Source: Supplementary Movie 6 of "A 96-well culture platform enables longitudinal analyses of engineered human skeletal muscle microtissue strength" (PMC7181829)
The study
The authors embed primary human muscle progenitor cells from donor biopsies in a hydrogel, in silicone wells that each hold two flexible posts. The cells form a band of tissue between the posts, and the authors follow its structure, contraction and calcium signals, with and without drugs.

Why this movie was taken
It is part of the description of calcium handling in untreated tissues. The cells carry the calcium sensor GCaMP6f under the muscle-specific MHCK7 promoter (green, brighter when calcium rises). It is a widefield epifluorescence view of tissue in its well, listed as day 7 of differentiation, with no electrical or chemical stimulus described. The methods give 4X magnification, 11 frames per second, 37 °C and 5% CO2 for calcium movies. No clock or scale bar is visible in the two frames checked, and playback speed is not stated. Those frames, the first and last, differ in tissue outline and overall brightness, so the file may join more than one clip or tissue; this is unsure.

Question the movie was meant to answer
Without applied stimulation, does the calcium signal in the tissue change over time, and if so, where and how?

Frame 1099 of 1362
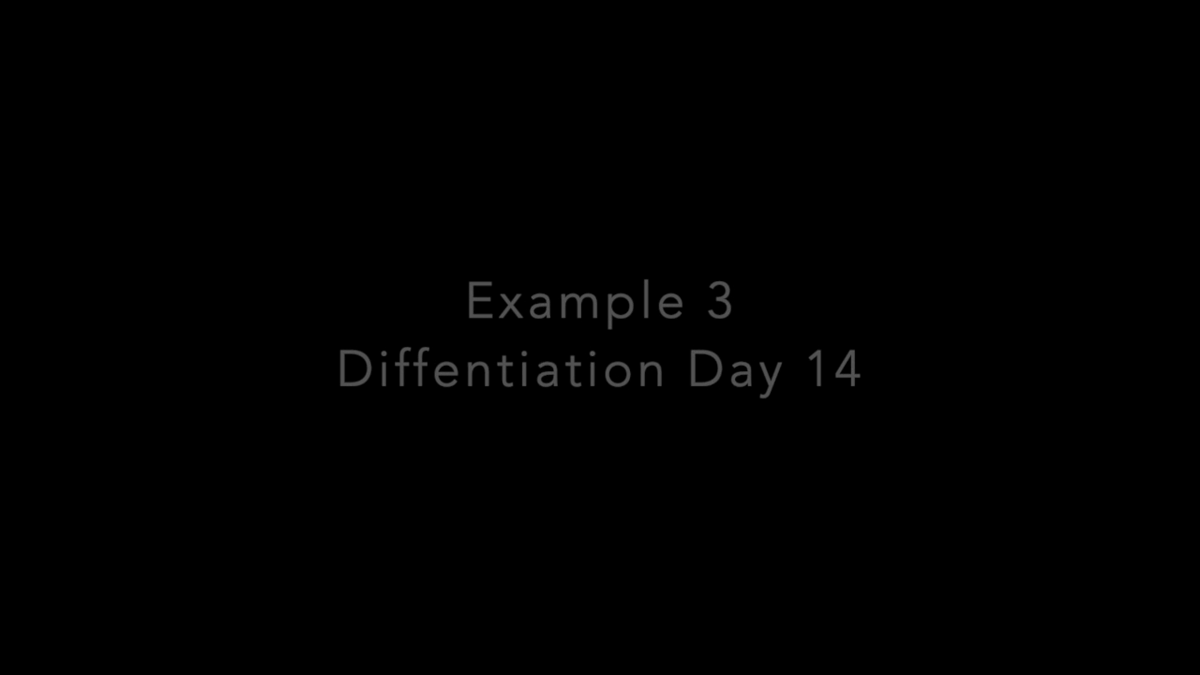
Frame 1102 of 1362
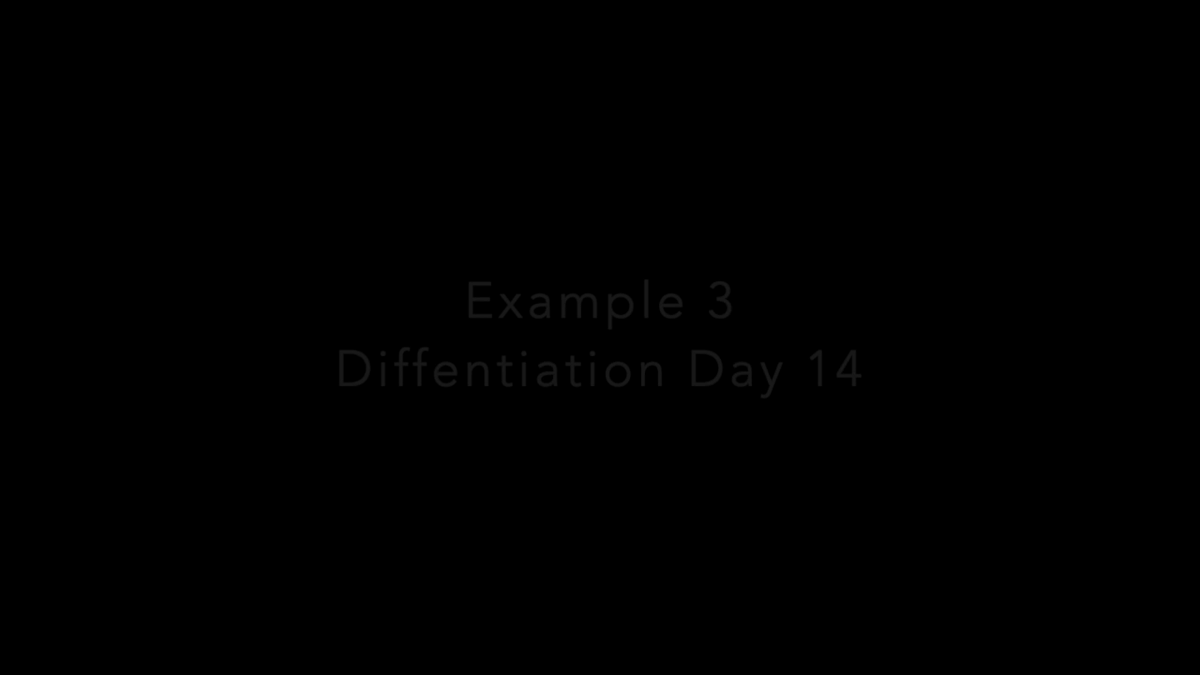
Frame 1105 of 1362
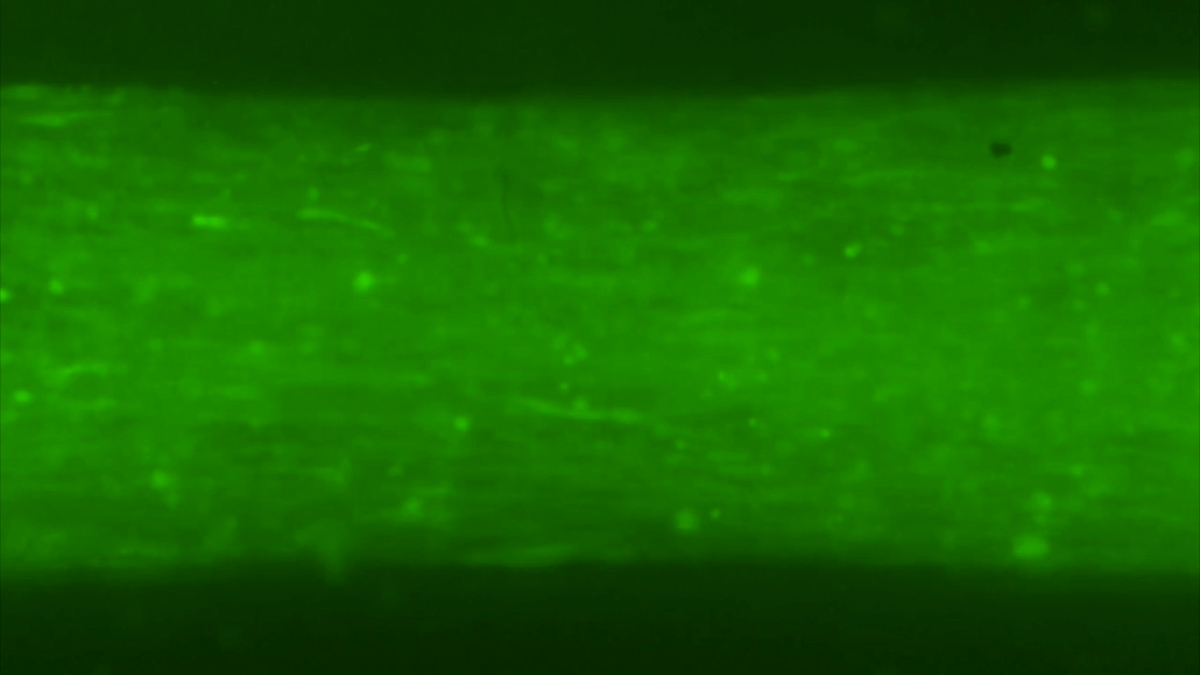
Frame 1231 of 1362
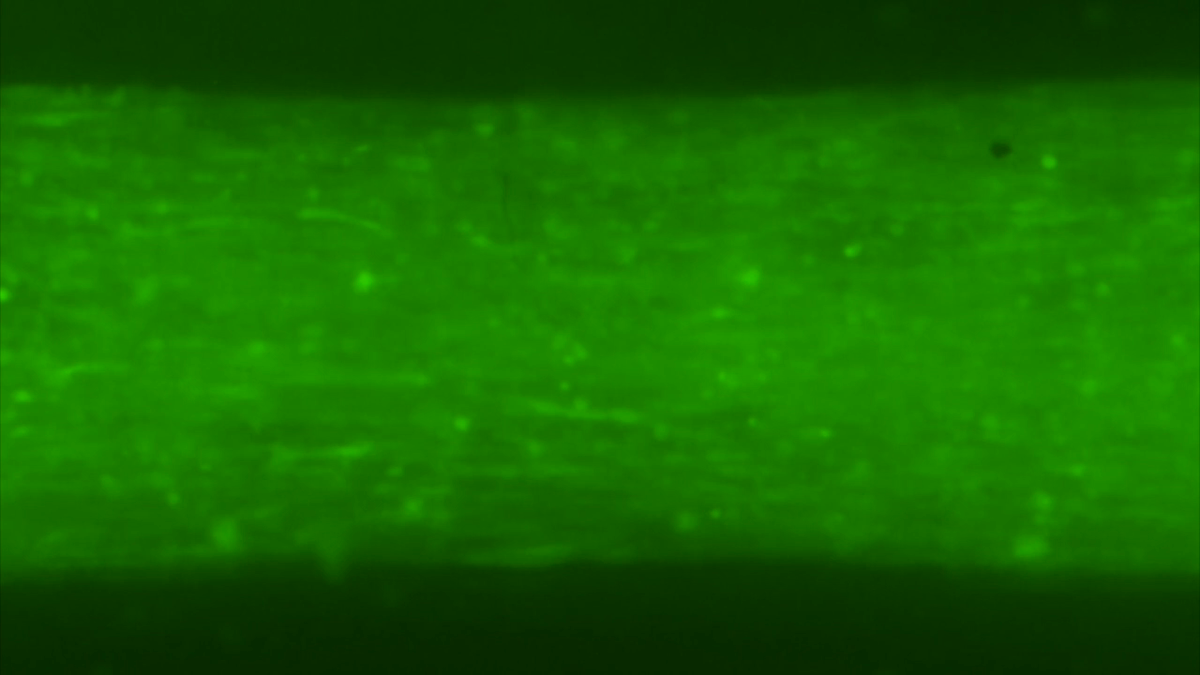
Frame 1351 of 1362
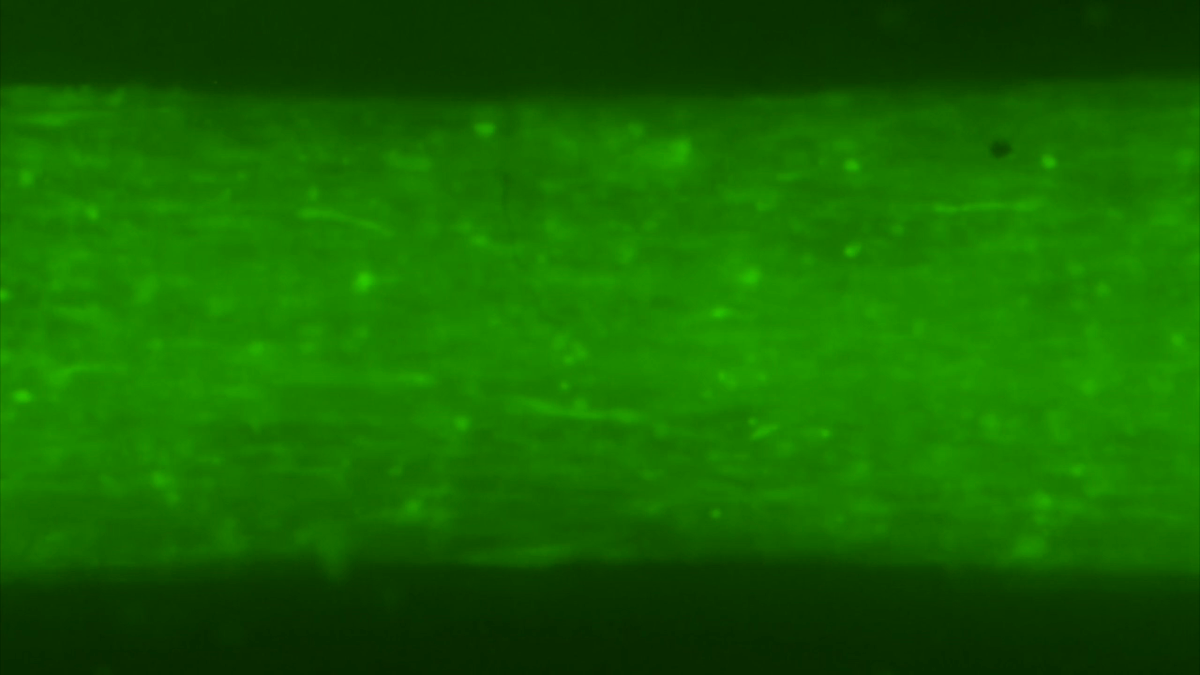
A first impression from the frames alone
Two neighbouring muscle cells seem to fire in the same order three times, the round cell first and the spindle second. Seen in the close-ups: the round cell is bright at 1105, dim at 1153-1181, bright at 1209-1237, dim at 1294 and bright again at 1322. The spindle is faint at 1105, bright at 1124, dim at 1181-1209, bright at 1231-1266, faint at 1294-1322 and bright at 1351. At each recurrence the spindle is still dark when the round cell is already bright, so light spilling over from one cell does not explain it. The summary compared only shared onsets between round cells, so a fixed lag between a round cell and an elongated one would have been missed. Inference: local coupling (gap junction, incomplete fusion or a diffusible signal) could pass excitation with a delay. Two independent oscillators with similar periods would also hold a constant lag over three cycles. A short oblique segment close by flares once, around 1261, and does not repeat with them.

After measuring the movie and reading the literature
Two muscle cells fire in order; cause unproven
In a 15-image clip of lab-grown human muscle, two neighbouring cells flash in the same order three times, but many cells far apart look just as ordered, so coupling between the two is not shown.

What cannot be tested comes first: whether one cell drives the other. That needs many cycles of this pair or a coupling blocker, and neither is available.

The order itself is real. In the Day 14 clip a round cell and a spindle-shaped cell 47 pixels away brighten and fade. In 3 of 3 recurrences the round cell is bright while the spindle is still at baseline; one image later the spindle is bright. The gap between them stays dark and the field moves at most 0.05 pixel, so spilled light and movement are excluded.

Sampling weakens it. The clip's 258 file frames hold 15 distinct images. The round cell's first onset precedes the clip, so only two lags can be measured, 1.41 and 0.89 images.

Chance can produce this. With similar periods and random phase, the spindle would follow at both events in 22% of draws. One order rule applied to all 41 repeatedly active spots passes 4 of 52 near ordered pairs and 41 of 1466 pairs more than 150 pixels apart; the round cell "leads" cells 272 and 421 pixels away just as well. This meets the first reader's refutation criterion. Shuffled positions give at least one near pair in 78% of shuffles.

One result goes the other way. By lagged correlation, near pairs on Day 14 exceed shuffled positions: 5 of 52 near against 27 of 1466 far, P=0.003. This survives removing the chosen pair (4 of 50, P=0.0065) and using unfiltered traces. But three of the five pairs share one cell and one is only 27 pixels apart, several thresholds were tried, and without the pair the stricter cut gives 1 of 50 (P=0.22). Days 10 and 7 show no excess (0 of 42 and 1 of 72), nor do the S7 and S8 baselines (9 of 378 near, 499 of 13220 far). In S9 an excess with filtered traces disappears with raw ones. The earlier zero of 365 near windows in S9 has too little power to count against coupling.

The paper reports spontaneous transients, but its text and Fig. 4 give no cell-by-cell timing. The nearest paper I opened, PMC5095645, proposes fast electrical coupling between partly fused rat myotubes.

Independent oscillators remain the best explanation for this pair (about 78%). Slow local coupling (about 13%) and parts of one cell (about 8%) remain open. The raw 11-frames-per-second recording over tens of cycles would decide.

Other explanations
1. Slow local coupling (gap junction, partial fusion, diffusible signal), about 13%. For: 3 of 3 recurrences in order; Day 14 near excess. Against: far pairs match as well (41 of 1466), and no near excess on Days 7 and 10 or in S7/S8; the S9 excess vanishes in raw traces. No mechanism tested.
2. Parts of one cell or a shared, out-of-focus myotube, about 8%. Would also make near pairs resemble each other. For: in S9 two sites 30 px apart fire together (r=0.94, lag 0). Against for this pair: the spindle is at baseline when the round cell peaks, in 3 of 3.
3. Light spill, drift or encoding, about 1%. Dark gap, drift at most 0.05 px, changes at genuine image updates.

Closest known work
PMC5095645 (passages read), the nearest: rat myotube cultures without neurons; field potentials propagate at 150-200 cm/s, and subthreshold potentials suggest electrically coupled, partly fused myotubes. Same: possible coupling between neighbouring cultured muscle cells. Differs: electrical, fast; no slow round-to-spindle calcium order.
PMC4337710 (passages read): human myobundles with MHCK7-GCaMP6 show spontaneous and stimulated calcium transients; no pairwise timing in the passages read.
PMC5760720 (abstract opening only): hPSC-derived muscle bundles with calcium transients.
Left as new: only the repeated order in one pair, whose cause is unproven. About seven searches were not exhaustive.

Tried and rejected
Spill, drift and duplicate frames. My earlier use of S9 as evidence against coupling (0 of 365 near vs 19 of 8067 far windows) is withdrawn: at the far rate only 0.86 near hits are expected, so zero has P=0.42. S9 phase locking is similar near and far (0.24 vs 0.25), from only 37 near pairs. The filtered S9 near excess (3/98, P=0.04; 6/98, P=0.01) was dropped because raw traces do not show it. A differenced scan in S9 recovered a planted 3-sample lag, but many far pairs passed too. S7/S8 baselines have only 9-17 samples, so they are weak. S6 image interval unknown; about 0.3 s if the file plays at 60 fps in real time (inference).

